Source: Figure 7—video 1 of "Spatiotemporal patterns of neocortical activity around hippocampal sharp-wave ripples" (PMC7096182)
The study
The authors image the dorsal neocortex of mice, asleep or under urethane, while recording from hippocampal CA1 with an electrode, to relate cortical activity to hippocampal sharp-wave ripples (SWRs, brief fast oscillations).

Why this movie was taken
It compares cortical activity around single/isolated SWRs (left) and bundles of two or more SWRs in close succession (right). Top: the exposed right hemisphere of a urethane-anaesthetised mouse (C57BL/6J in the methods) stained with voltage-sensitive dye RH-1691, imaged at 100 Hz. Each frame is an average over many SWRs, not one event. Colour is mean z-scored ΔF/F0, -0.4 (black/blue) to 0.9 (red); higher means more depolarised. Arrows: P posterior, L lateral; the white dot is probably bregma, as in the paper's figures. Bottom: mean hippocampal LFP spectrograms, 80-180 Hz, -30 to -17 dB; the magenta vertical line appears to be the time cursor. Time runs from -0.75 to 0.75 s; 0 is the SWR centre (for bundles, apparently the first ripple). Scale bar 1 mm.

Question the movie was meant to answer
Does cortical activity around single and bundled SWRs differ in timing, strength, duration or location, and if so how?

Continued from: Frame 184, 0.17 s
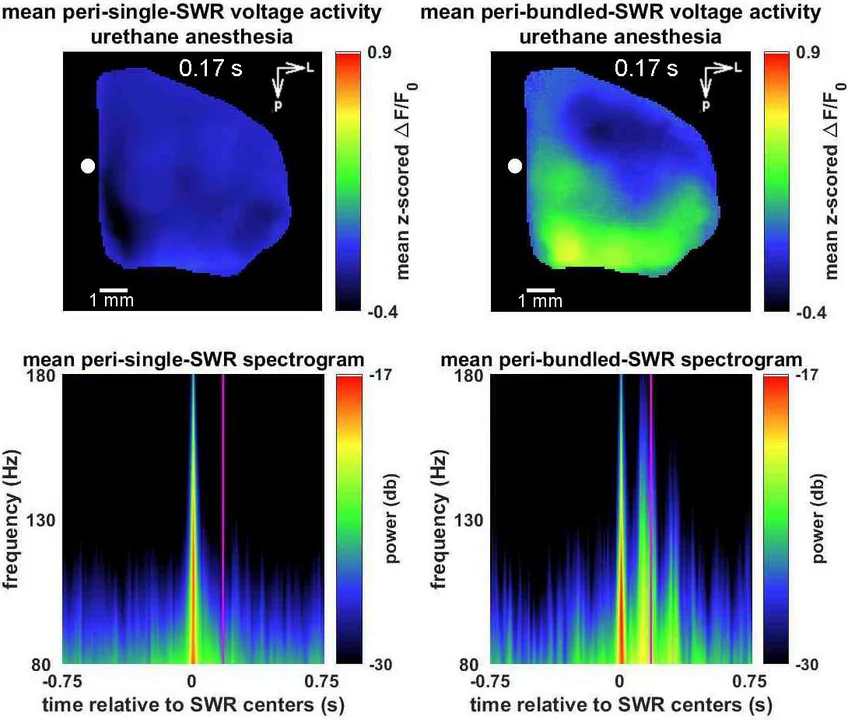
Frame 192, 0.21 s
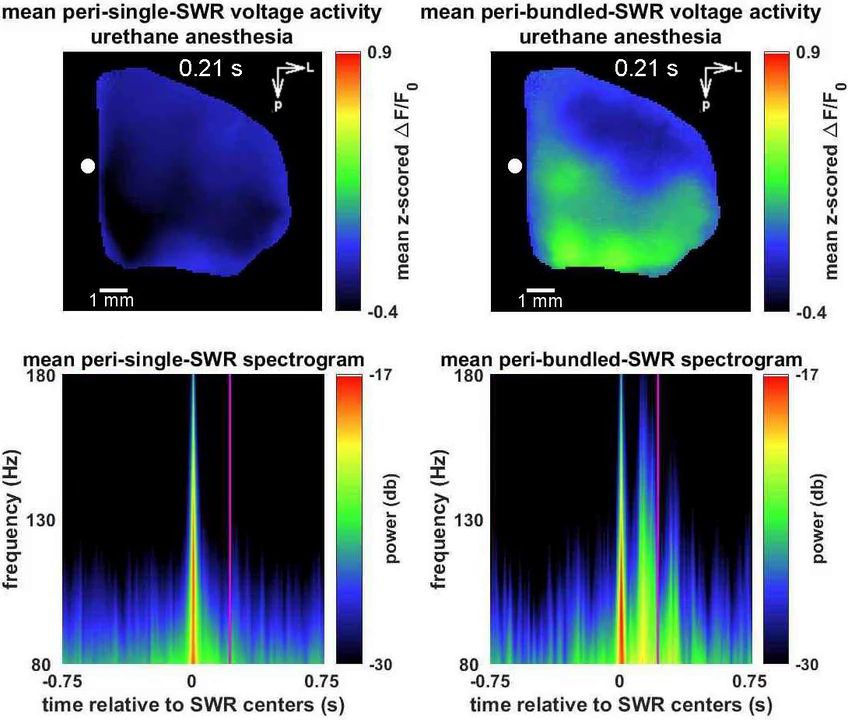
After single ripples, cortex sinks into a deep down state that spreads through midline and lateral areas. The floor-level zone grows out of probable retrosplenial cortex, while a second low at the posterolateral margin deepens in place; by 0.21 s a dark band nearly joins them, with the posterior edge still spared. These two regions were also among the first to depolarise before singles, so networks active longest may tire first, though coordinated inhibition or thalamic withdrawal could give the same order. Deep hyperpolarisation flanks the up state in singles too, so it is not peculiar to bundles. The slow-band filtering of this signal can itself deepen the dips on either side of a peak.

Around bundles, the posteromedial focus loses its lead, falling from about 0.5 to 0.35, close to its posterior neighbours, but the second pulse carries on elsewhere. Medial cortex behind bregma, probably hindlimb or parietal, stands out as its own focus near 0.2, central cortex rises to about 0.07, and anteromedial cortex climbs out of its low from about -0.25 to -0.16. Renewed input after CA1's second average ripple may keep these networks up, or they may share a drive with it. CA1 is now between its average second and third bursts.

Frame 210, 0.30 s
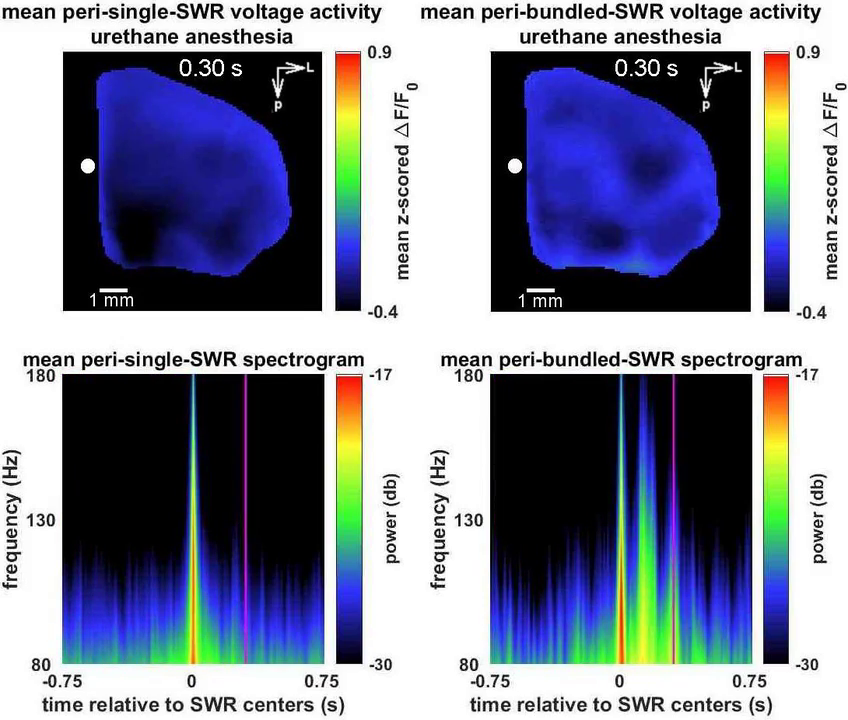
Around bundles, the posterior up state now ends, roughly 0.13 s later than around singles. My last note's second pulse held only briefly: most posterior cortex drops from about 0.3 to below its mean by 0.28 s. A low opens within posterior, probably visual, cortex by 0.25 s and deepens in place, while a second sharpens in lateral somatosensory cortex. That cortex had been only briefly and weakly depolarised, so fatigue after activity is unlikely to explain both sites; local inhibition or loss of thalamic drive may contribute. The posterior edge again holds out longest, as after singles.

CA1 reaches its average third burst near 0.3 s with no cortical rebound. Bundles may often end before then, diluting any response, or late ripples may not need a strong posterior up state.

After singles, anterior and lateral-edge cortex begin lifting from their down state, while probable retrosplenial cortex stays at the display floor and lateral visual cortex is still sinking. Bundles thus prolong the cycle, though their following low is so far shallower.

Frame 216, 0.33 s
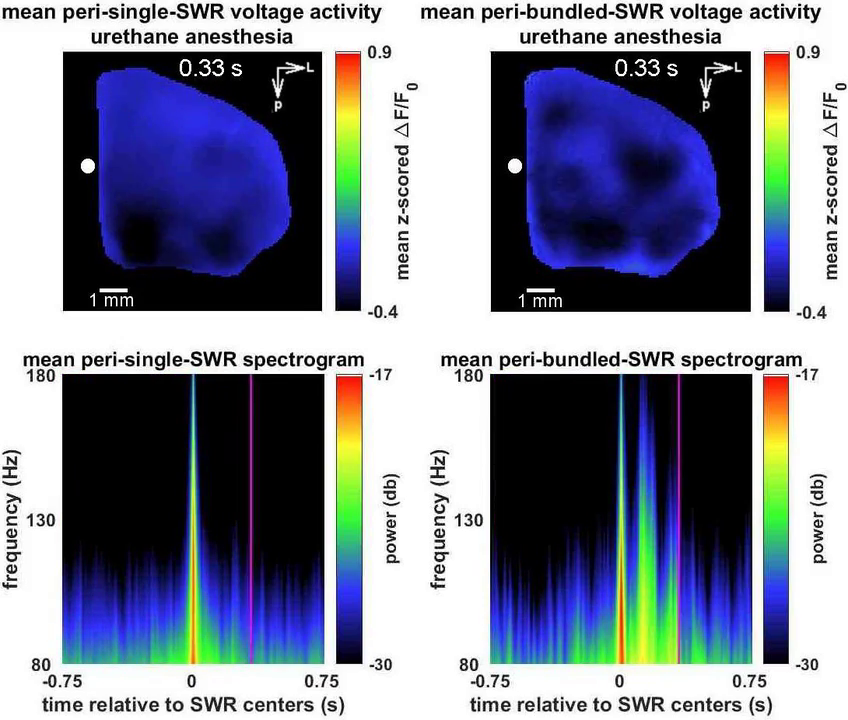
After a bundle, cortex sinks into its down state at several separate sites rather than as one sweep. Lateral somatosensory cortex and posterior, probably visual, cortex deepen in place and broaden, with cores now at or close to the display floor. Weaker lows sharpen in anteromedial cortex, probably motor, and beside the midline behind bregma, while the posterolateral low also darkens. Local inhibition or uneven withdrawal of thalamic drive could silence these networks separately. The posterior edge loses most of its remaining depolarisation. My last note's "shallower" low therefore no longer holds at the deepest sites, although the cortex between them remains less hyperpolarised.

After singles, most of the hemisphere changes little while the floor-level core in probable retrosplenial cortex shrinks. A second low, in probable lateral visual cortex, is meanwhile still deepening, to about -0.37, so singles are not simply leaving their down state as bundles enter theirs. CA1's average third burst is waning, still without a cortical rebound.

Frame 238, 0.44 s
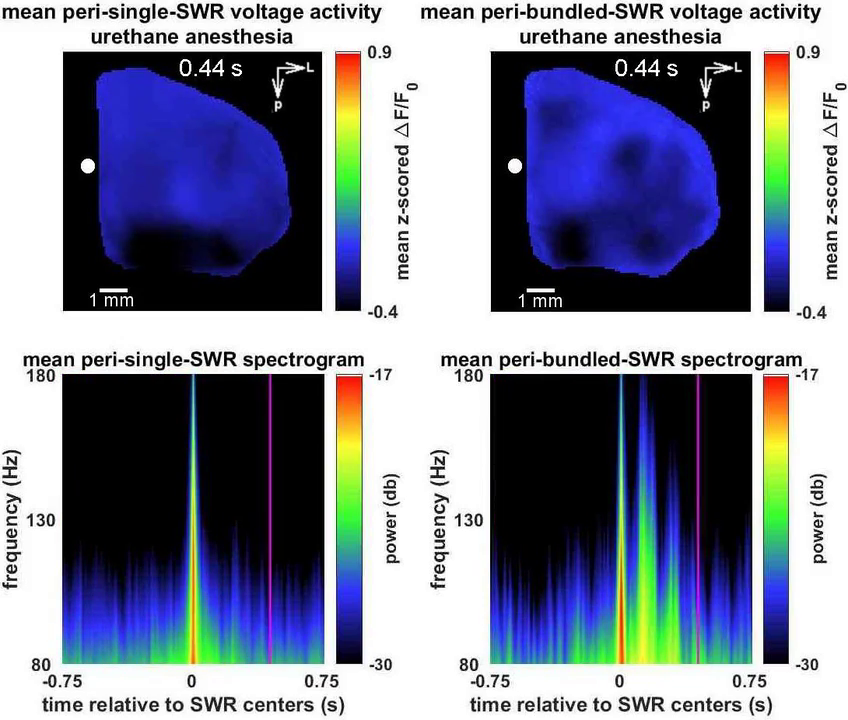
After a bundle, cortex reaches the bottom of its down state near 0.35-0.36 s and is already climbing out, anterior and central areas first, probably as adaptation currents decay and recurrent or thalamic drive returns. The lows in anteromedial and lateral somatosensory cortex shrink and fade largely in place from about 0.38 s. The posterior low breaks up, leaving a floor-level core in posteromedial cortex, probably retrosplenial or medial visual, which fits that region having been among the most active. Most recovered cortex is still just below its mean, so this is release from the down state, not yet a new up state.

After singles, anterior cortex changes little, but the posteromedial and lateral visual lows join along the posterior edge by about 0.38 s. The core's shrinkage in my last note was therefore temporary: posterior hyperpolarisation now lasts longer and is more uniform after singles. Variable bundle lengths could blur the bundle low. CA1's third burst has ended, so bundle recovery begins without a further average ripple.

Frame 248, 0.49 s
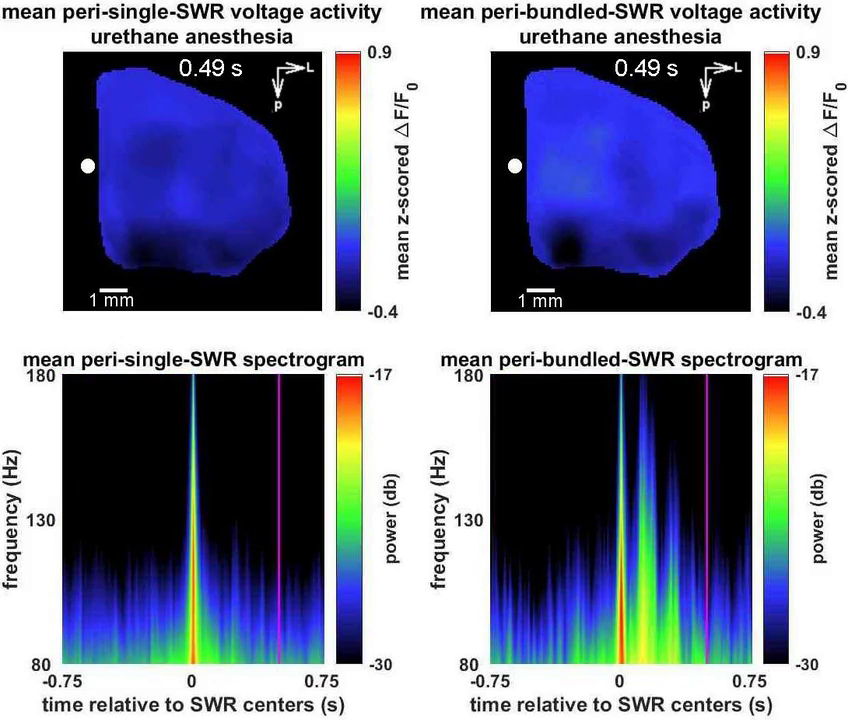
After a bundle, anterior and central cortex complete their release from the down state, and one site may be starting to go further. Lateral to the midline and just behind bregma, probably in hindlimb or trunk somatosensory cortex, a patch brightens from about 0.47 s to just below its mean. A similar spot appears anterolaterally, probably in forelimb or motor cortex. Returning thalamic or recurrent drive could favour these sites, but the rise is too small to call an up state. The anteromedial and lateral somatosensory lows fade in place, so these areas probably recover locally rather than by a passing wave.

Probable retrosplenial or medial visual cortex stays at the display floor, in a compact core. After singles, the posterior band now lifts and splits into a medial remnant and a weaker posterolateral low. My last note's longer posterior hyperpolarisation after singles thus no longer holds posteromedially, where the bundle core is now the darker. CA1 shows no new average ripple.

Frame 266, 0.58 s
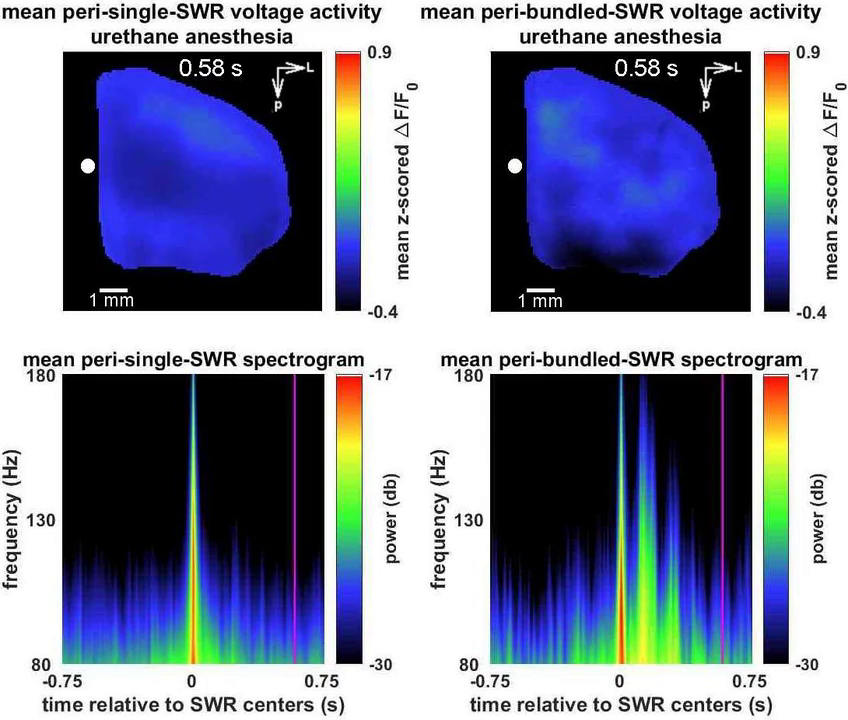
Sensorimotor cortex now begins to depolarise weakly after both conditions, while posterior cortex follows opposite courses. After singles, the posterior remnants lift by about 0.53 s, and from about 0.55 s a band in anterolateral cortex, probably motor and somatosensory, rises to about its mean. Probable sensorimotor cortex near bregma stays lower, and its low broadens laterally.

After bundles, the patch behind bregma does not build. Instead the peak passes forward, from there at about 0.50 s, to beside bregma at 0.54 s, to probable motor cortex at 0.58 s, nearly 3 mm in some 80 ms, and a separate lateral somatosensory patch appears from about 0.53 s. A weak travelling wave, or areas recovering at slightly different times under shared thalamic drive, could give this order, although residual fluctuation remains possible because none of these peaks rises more than 0.02 above the mean. The posteromedial core shrinks by 0.55 s, but hyperpolarisation then spreads laterally along the posterior edge, near the display floor. My "compact core" was therefore temporary; posterior networks may be entering another down state, or events may be recovering out of step. CA1 shows no new average ripple, so the sensorimotor rises have no ripple burst to explain them.

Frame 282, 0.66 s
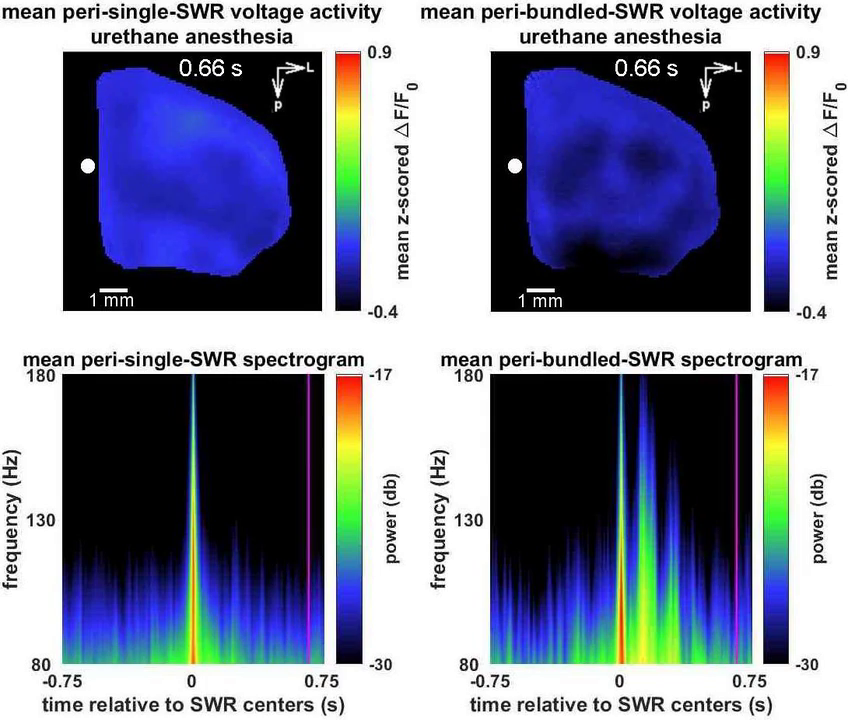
After bundles, sensorimotor cortex gives up its weak depolarisation and much of the hemisphere sinks into a second hyperpolarised phase, about 0.3 s after the first trough. The lateral somatosensory patch fades by about 0.62 s, while the anteromedial, probably motor, focus lasts until about 0.64 s. This focus lies closer to the midline, by some 2 mm, than the anteromedial site that held on longest in the two pulses before the bundle, so it is probably a different network. Separate lows then deepen in lateral cortex level with bregma and beside the midline behind bregma, the latter extending anterolaterally by 0.66 s. Less hyperpolarised cortex between them argues against one wave sweeping forward from the posterior edge, which stays at the display floor. Local inhibition or loss of shared thalamic drive could silence these networks separately. This favours my suggestion of another down state over events merely recovering out of step, though a small average could still fluctuate this much.

After singles, the anterolateral band fades gently and the hemisphere evens out just below its mean. Late hyperpolarisation thus marks bundles, without a new average CA1 ripple.

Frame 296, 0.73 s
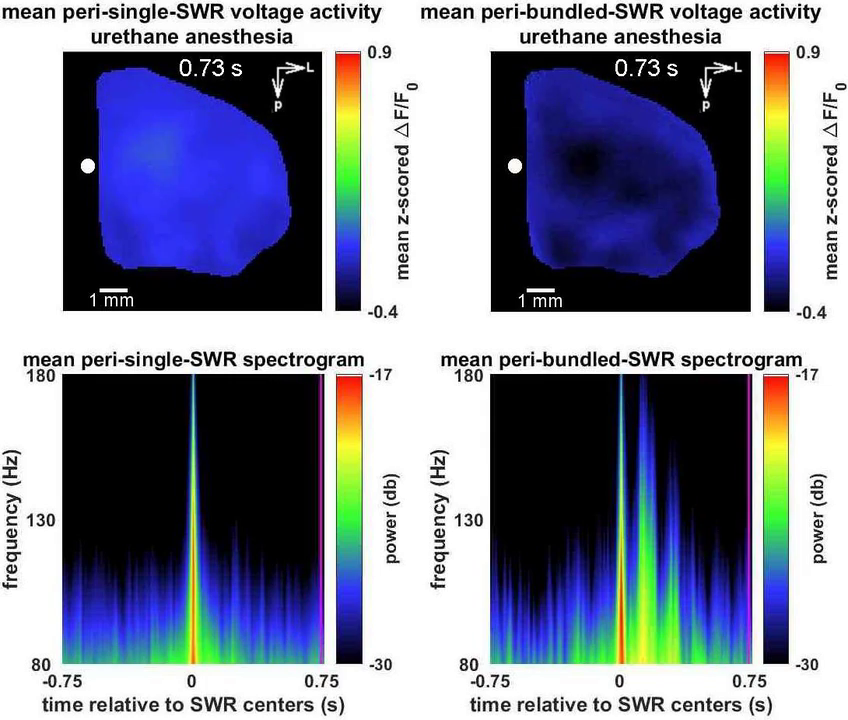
After bundles, the second hyperpolarised phase moves out of posterior cortex and settles in sensorimotor cortex. The posterior edge, which my last note left at the display floor, lifts steadily from about 0.68 s, while the low lateral to the midline near bregma, probably hindlimb or trunk somatosensory cortex, deepens in place to the floor by 0.72 s. The anterolateral low loses its separate core by about 0.70 s and merges into a band reaching posterolaterally. The near-bregma site was among those that brightened first after the bundle trough, so its networks may cycle back into a down state early, although a small average could still fluctuate.

After singles, the hemisphere evens out slightly below its mean, while a slow rise near the same site, under way since about 0.6 s, becomes its highest point, too small to call an up state. Without a new average CA1 ripple, these late differences probably reflect cortical cycling: bundles accompany a longer posterior up state and deeper surrounding swings, rather than a consistently different location or a much higher peak.

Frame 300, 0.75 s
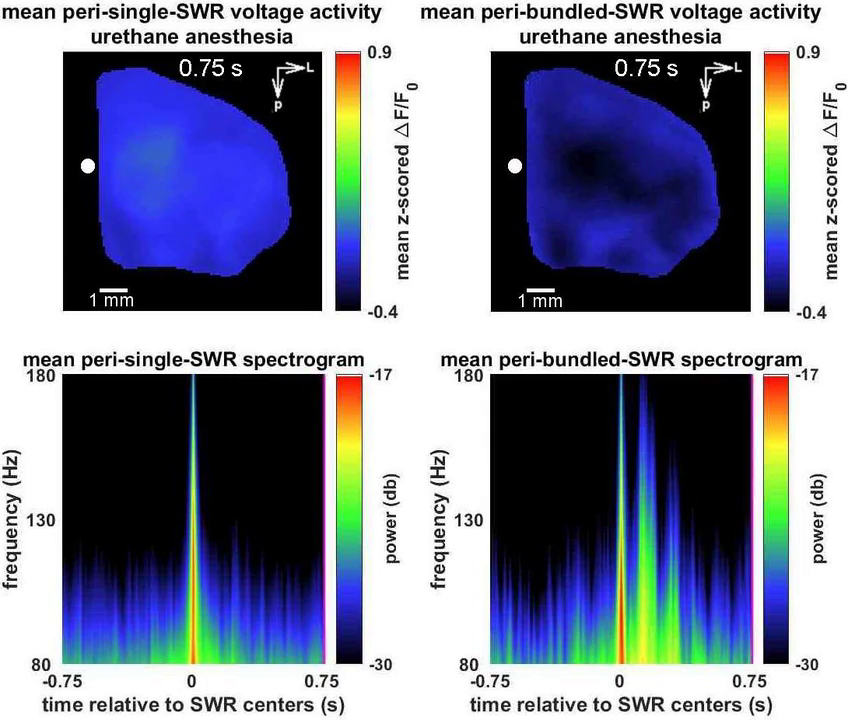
The same patch of cortex near bregma, probably hindlimb or trunk somatosensory, ends the movie in opposite states. After singles, its faint depolarisation strengthens and broadens posteriorly over about 20 ms, to around its mean. Recurrent or thalamic drive may be starting another up state there, but the rise is still small.

After bundles, that site stays near the display floor, and its low continues into a band that darkens posterolaterally, probably through lateral somatosensory cortex. A patch of posterior, probably visual, cortex recovers slightly between remaining lows, so hyperpolarisation has not fully left posterior cortex, as my last note implied. CA1 shows no new average ripple, which fits the two conditions being at different phases of ongoing cortical cycling, though uneven averaging could contribute.

Overall, both conditions centre on posteromedial cortex and reach similar peaks, but bundles accompany a longer up state, with a weak second pulse in several areas, preceded by deeper hyperpolarisation. Whether cortex causes the extra ripples, or they prolong its activity, remains open.

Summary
Under urethane, cortical networks alternate between depolarised up states, sustained by recurrent and thalamic excitation, and hyperpolarised down states. CA1 ripples fell at a consistent phase of this cycle. Before bundles, posterior cortex sank to the display floor from about -0.6 s, and the low spread past bregma by -0.28 s while two anterior depolarisations rose and collapsed. Before singles, posterior cortex also reached the floor, near -0.48 s, but over less than half the area, and it had lifted off by about -0.35 s.

Both conditions then depolarised from about -0.2 s, before the ripple. Singles led along the midline; bundles recovered at separate sites. By -0.01 s both centred on posteromedial cortex, probably medial visual and retrosplenial, while anterior sensorimotor cortex lay below its mean.

After singles, the up state peaked near 0.02 s, close to 0.9, and was over by 0.14 s. Around bundles the same spot passed 0.9 at 0.04-0.06 s, stayed near 0.5 at 0.17 s and ended by 0.28 s. Meanwhile cortex behind bregma, central cortex and the posterolateral margin turned up again after about 0.12 s, following the average second ripple. Both conditions entered down states, bundles later. Adaptation, inhibition or lost thalamic drive could end these up states. By 0.75 s, singles were rising weakly near bregma while bundles were low there.

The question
The movie answers this partly. Duration differs most: the bundle up state ends about 0.13 s later, clearest from 0.08 to 0.26 s, and includes a weak second pulse that singles lack. Peak strength hardly differs: the posteromedial peak is only slightly higher and later, and the posterior average is if anything a little lower. The preceding hyperpolarisation is deeper, wider and longer before bundles, clear at -0.34 and -0.28 s, which agrees with a larger deactivation before bundled ripples reported from sleep (PMC9876570). The main location does not differ: at -0.01 s both conditions peak in the same posteromedial cortex. Earlier and later patterns differ regionally, including at 0.44 and 0.75 s, but these are weaker and could partly reflect fewer or less uniform bundle events. Without event counts or variability, and with clipping at both ends of the scale, the sizes stay uncertain. The signal carries little above 6 Hz, and the paper's companion movies are filtered to 0.5-6 Hz; such filtering blurs close pulses and can deepen the dips beside a peak. An average cannot show cause.

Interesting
1. A deeper, longer posterior down state precedes bundles. It may synchronise the next up state, so that it lasts long enough to support repeated ripples. I am fairly sure of the pattern, unsure of the cause. Test whether down-state depth in unfiltered signals predicts ripple number event by event, then silence retrosplenial cortex briefly and count the ripples that follow.

2. Anterior sensorimotor cortex stays out of the posterior up state. Around singles it simply remains near -0.18; around bundles its brief recovery falls by about 0.2 as posterior cortex depolarises. Long-range inhibition or separately timed thalamic drive could produce this opposition. I am confident of the pattern, but normalisation or global signal removal could exaggerate it. Test with laminar recordings in both regions and optogenetic retrosplenial activation.

3. The posteromedial up state outlasts the single one before the average second ripple, yet about 40% of the imaged cortex, mostly outside that focus, then rises again, against 6% after singles. Persistence may permit further ripples, while those ripples, or a drive shared with them, may re-excite other areas. In awake mice, stronger CA3 depolarisation precedes ripple doublets than isolated ripples (PMC9275824), so hippocampal input could also matter. My confidence in the second pulse is good, in its cause low. Realign to each second ripple, and interrupt ripples after the first to see whether the second pulse and the long up state survive.

